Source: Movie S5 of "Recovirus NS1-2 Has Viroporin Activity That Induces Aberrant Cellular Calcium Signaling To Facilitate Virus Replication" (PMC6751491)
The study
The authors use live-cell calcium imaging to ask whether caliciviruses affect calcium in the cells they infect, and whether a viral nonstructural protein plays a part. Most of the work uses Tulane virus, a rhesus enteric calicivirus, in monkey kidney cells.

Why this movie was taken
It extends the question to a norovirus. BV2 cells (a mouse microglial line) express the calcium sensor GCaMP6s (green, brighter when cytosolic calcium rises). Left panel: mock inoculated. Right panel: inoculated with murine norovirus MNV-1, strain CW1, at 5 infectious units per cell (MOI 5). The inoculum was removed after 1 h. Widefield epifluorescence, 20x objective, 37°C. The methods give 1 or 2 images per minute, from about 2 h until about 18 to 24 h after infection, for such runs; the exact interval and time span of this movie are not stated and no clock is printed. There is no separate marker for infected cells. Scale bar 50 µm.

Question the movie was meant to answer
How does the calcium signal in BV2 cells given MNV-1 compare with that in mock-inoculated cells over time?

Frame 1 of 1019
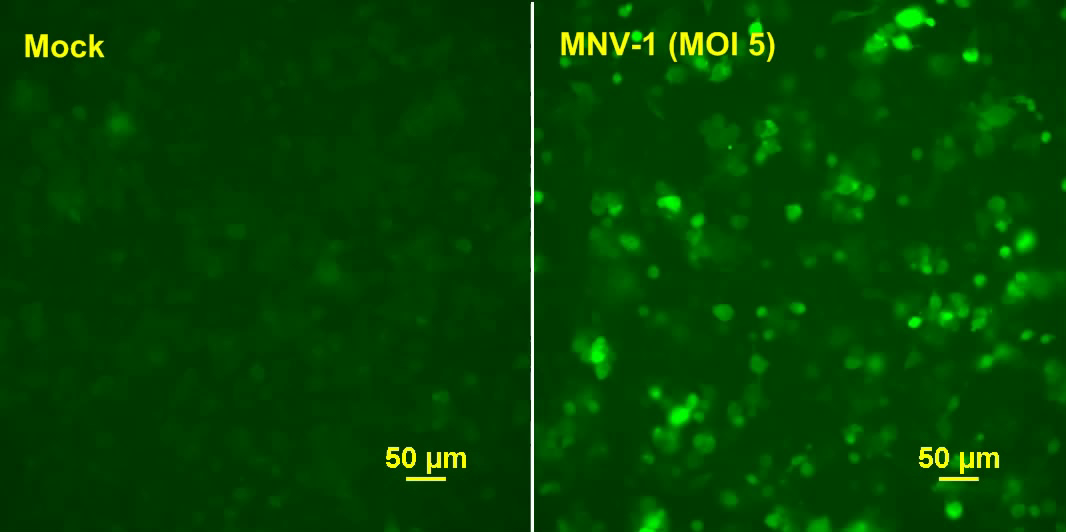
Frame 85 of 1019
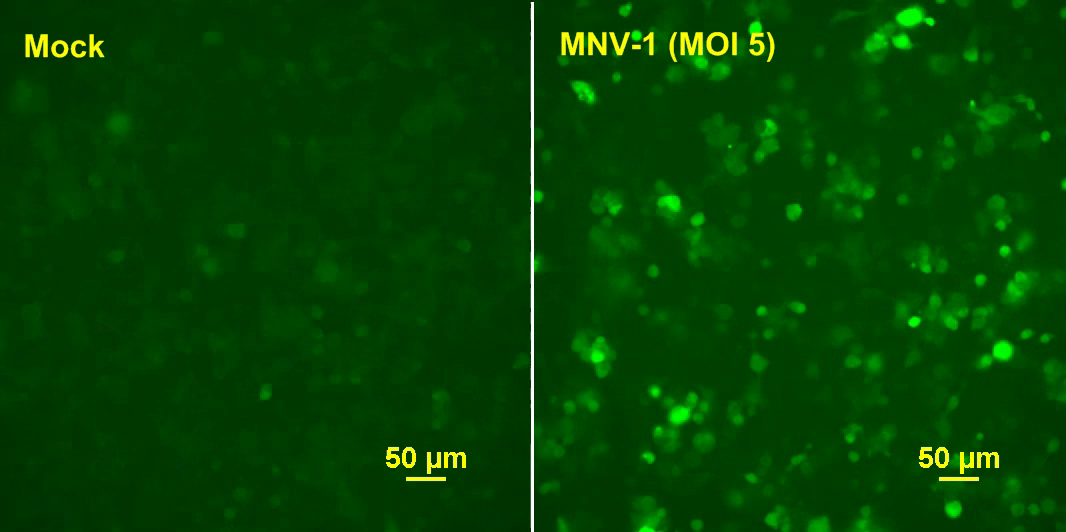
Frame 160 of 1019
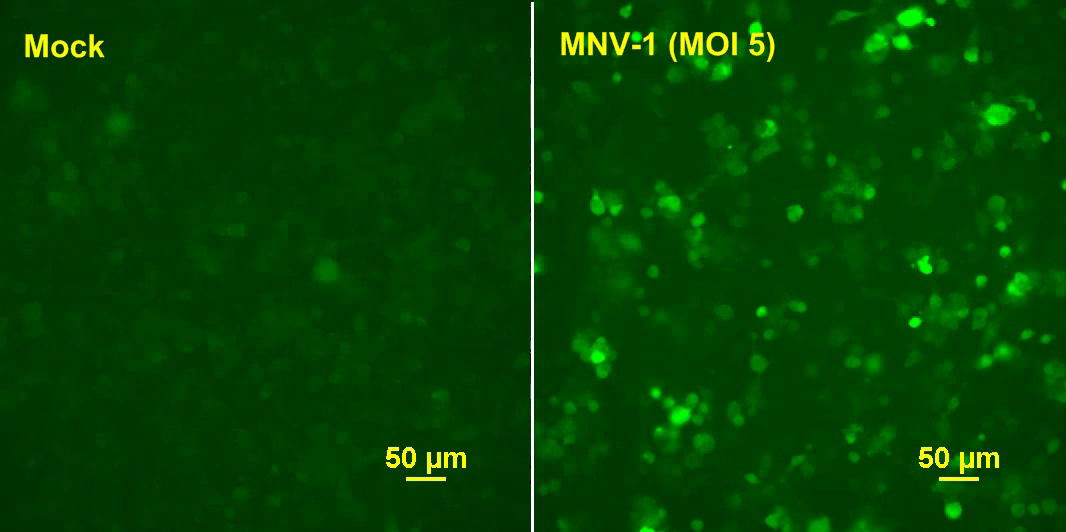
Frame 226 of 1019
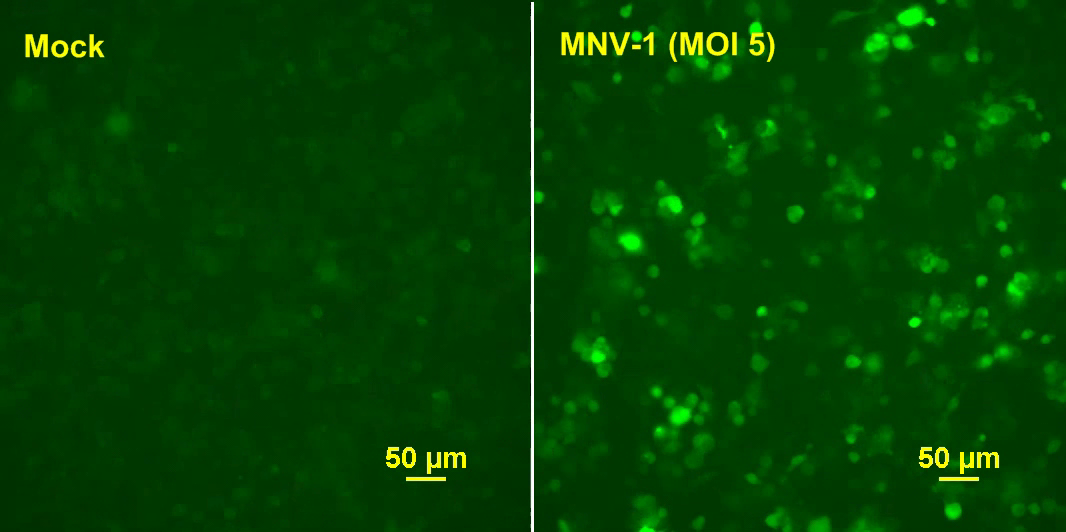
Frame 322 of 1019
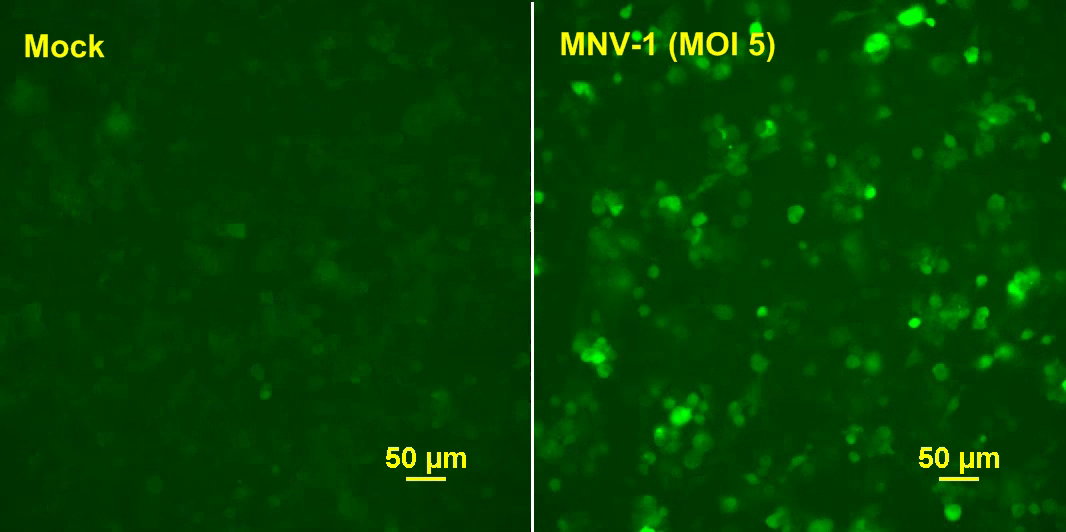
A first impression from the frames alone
Smooth, often spike-free sensor loss at scattered times. Frames and notes: about a third of early bright inoculated cells (27 of 75) lose more than half their signal for good, typically over about 75 frames, against 2 of 79 faint mock cells. If this is death, it often proceeds without a visible terminal calcium surge, unlike a simple calcium-overload model. Known: infected macrophages lose viability in this general period. Inference: slow membrane leak, sensor degradation, host or viral shutdown of sensor synthesis, or detachment.

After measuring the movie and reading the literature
Bright steady cells silently lose their calcium sensor
In one norovirus-treated culture, 34 of 112 cells that began bright later lost most of their calcium-sensor signal for good, 31 of them with no visible final flash, which probably means that already damaged cells leaked out their sensor, although neither death nor infection was tested.

Three tests this finding needs cannot be run on these files: a death dye or inert fluorophore to show leakage, ionophore to show whether sensor remains, and an infection marker or inactivated-virus arm to show cause. What follows is one field per arm.

What is seen is sound. Of 112 cells bright at the start of the MNV panel, 34 lost more than half their signal in a step and never regained it; 31 of the 34 showed no excursion of 1.3 times plateau or more in the preceding 120 frames, and three did. Added surges of 50% would have been caught in 33 of 34, but of 30% in only seven, so weak or single-frame surges remain possible. In a stricter, quiet-selected set of 32 the fall took a median 68 frames and left 10-20%. Silhouettes often dim in place and neighbours do not change. Drift, defocus and clipping do not explain it, nor does choosing bright cells and watching them regress.

Mock has no strict step in 184 cells, and at matched low brightness the contrast is 13/77 against 0/63. This is weaker than it looks: mock has almost no cells as bright as most fading ones, the next brightness band is not significant (19/85 against 0/11), and simple endpoint loss is common in mock too (15/70). The Tulane virus movies gave no clean example, and S3 shows no excess over mock.

The likeliest meaning is that a membrane became leaky and the soluble sensor escaped. Loss of a soluble probe is an established sign of necrosis (PMC5253725) and MNV is known to permeabilise macrophages (PMC6502405). Here it is inference.

The suggestion that this counts against calcium overload does not follow. In the strict set 30 of 32 cells showed no transient above 30% at any time before the fall. Bright unresponsive GCaMP cells accompany cell injury elsewhere (PMC11232372). If calcium was already high, or the sensor near saturation, before the first frame, no terminal surge could appear.

Nor is virus shown to be the cause. Losses begin by frame 95 and fit a constant rate instead of gathering at the 9-12 h or later when MNV death is reported. A crude inoculum, handling or a different well are equal candidates.

The paper does not report the losses; Fig 7A counts spikes. What is left as new is small: a known optical sign of cell death, seen in GCaMP microglia given MNV. Its use is as a caution, since silent or dying cells may lie among the near-zero points of Fig 7A.

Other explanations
1. Calcium returning to rest, sensor intact: about 15%. For: GCaMP dims when calcium falls; ionophore was not added. Against: strict cells show almost no later excursion (median 4%, partly selected) while retained cells often spike (240/576 windows); the fall is slow and permanent.
2. Sensor degradation or acid quenching in an intact dying or engulfed cell: about 11%. For: slow fall, silhouette stays. Against: sharp onset after a long plateau; no engulfing cell identified.
3. Translation shutoff: about 3%. For: MNV NS3 represses translation. Against: expected slow and synchronous, not scattered steps.
4. Detachment or focus loss: about 5%. For: a few residuals near zero. Against: no drift, no ring brightening.
5. Bleaching, compression, clipping: about 1% for strict steps. For: background dims and early frames nearly repeat. Against: dimming is smooth; 1/32 clipped.
Rival on cause: damage by crude stock (grown to about 95% CPE), handling or a different well, rather than infection. As likely as infection; no irradiated-MNV arm.

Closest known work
Nearest: PMC5253725 (opened): time-lapse loss of a soluble FRET probe identifies primary or secondary necrosis (45 min-3 h after caspase activation). Same: the optical event. Differs: drug-treated cancer cells with a retained mito-DsRed control. Left as new: only the occurrence in GCaMP BV2 cells given MNV, from a long plateau usually without a surge.
PMC6502405 (opened): MNV-infected primary macrophages become SYTOX/PI permeable from about 12 h, live imaging; no calcium.
PMC12212872 (opened): SYTOX minimal at 6-8 h in MNV3-infected BV2, viability reduced at 24 h; population data.
PMC2753316 (opened): MNV-1 in RAW264.7, caspase activity from 2 h, >80% viable at 18 h; no calcium.
PMC11398682 (opened): viability loss (LDH) from about 9 h in iBMDM; NS3 translation repression.
PMC11232372 (opened): 'GCaMP-filled' bright unresponsive neurons accompany PI+ cells in brain slices; fade not reported in passages read.
PMC8720079 (opened): gradual permeabilisation in secondary necrosis, dextrans; no calcium result in passages read.
No GCaMP plateau-then-loss report for norovirus was found in the title/abstract searches.

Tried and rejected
Regression to the mean, drift, defocus, clipping, bleaching do not explain the strict steps. Endpoint loss alone rejected as a criterion because mock gives 15/70. Quiet-selected set rejected as the count for 'no surge' because it is circular; replaced by 31/34 with a spike-in sensitivity test. Early quiet state as predictor of step loss: not significant, p=0.14. A late surge in losses: not found, constant hazard p=0.86. Rise-then-loss: 19 ROIs detected, most are transients ending. A check printed no text and was rerun as 21 and 22.

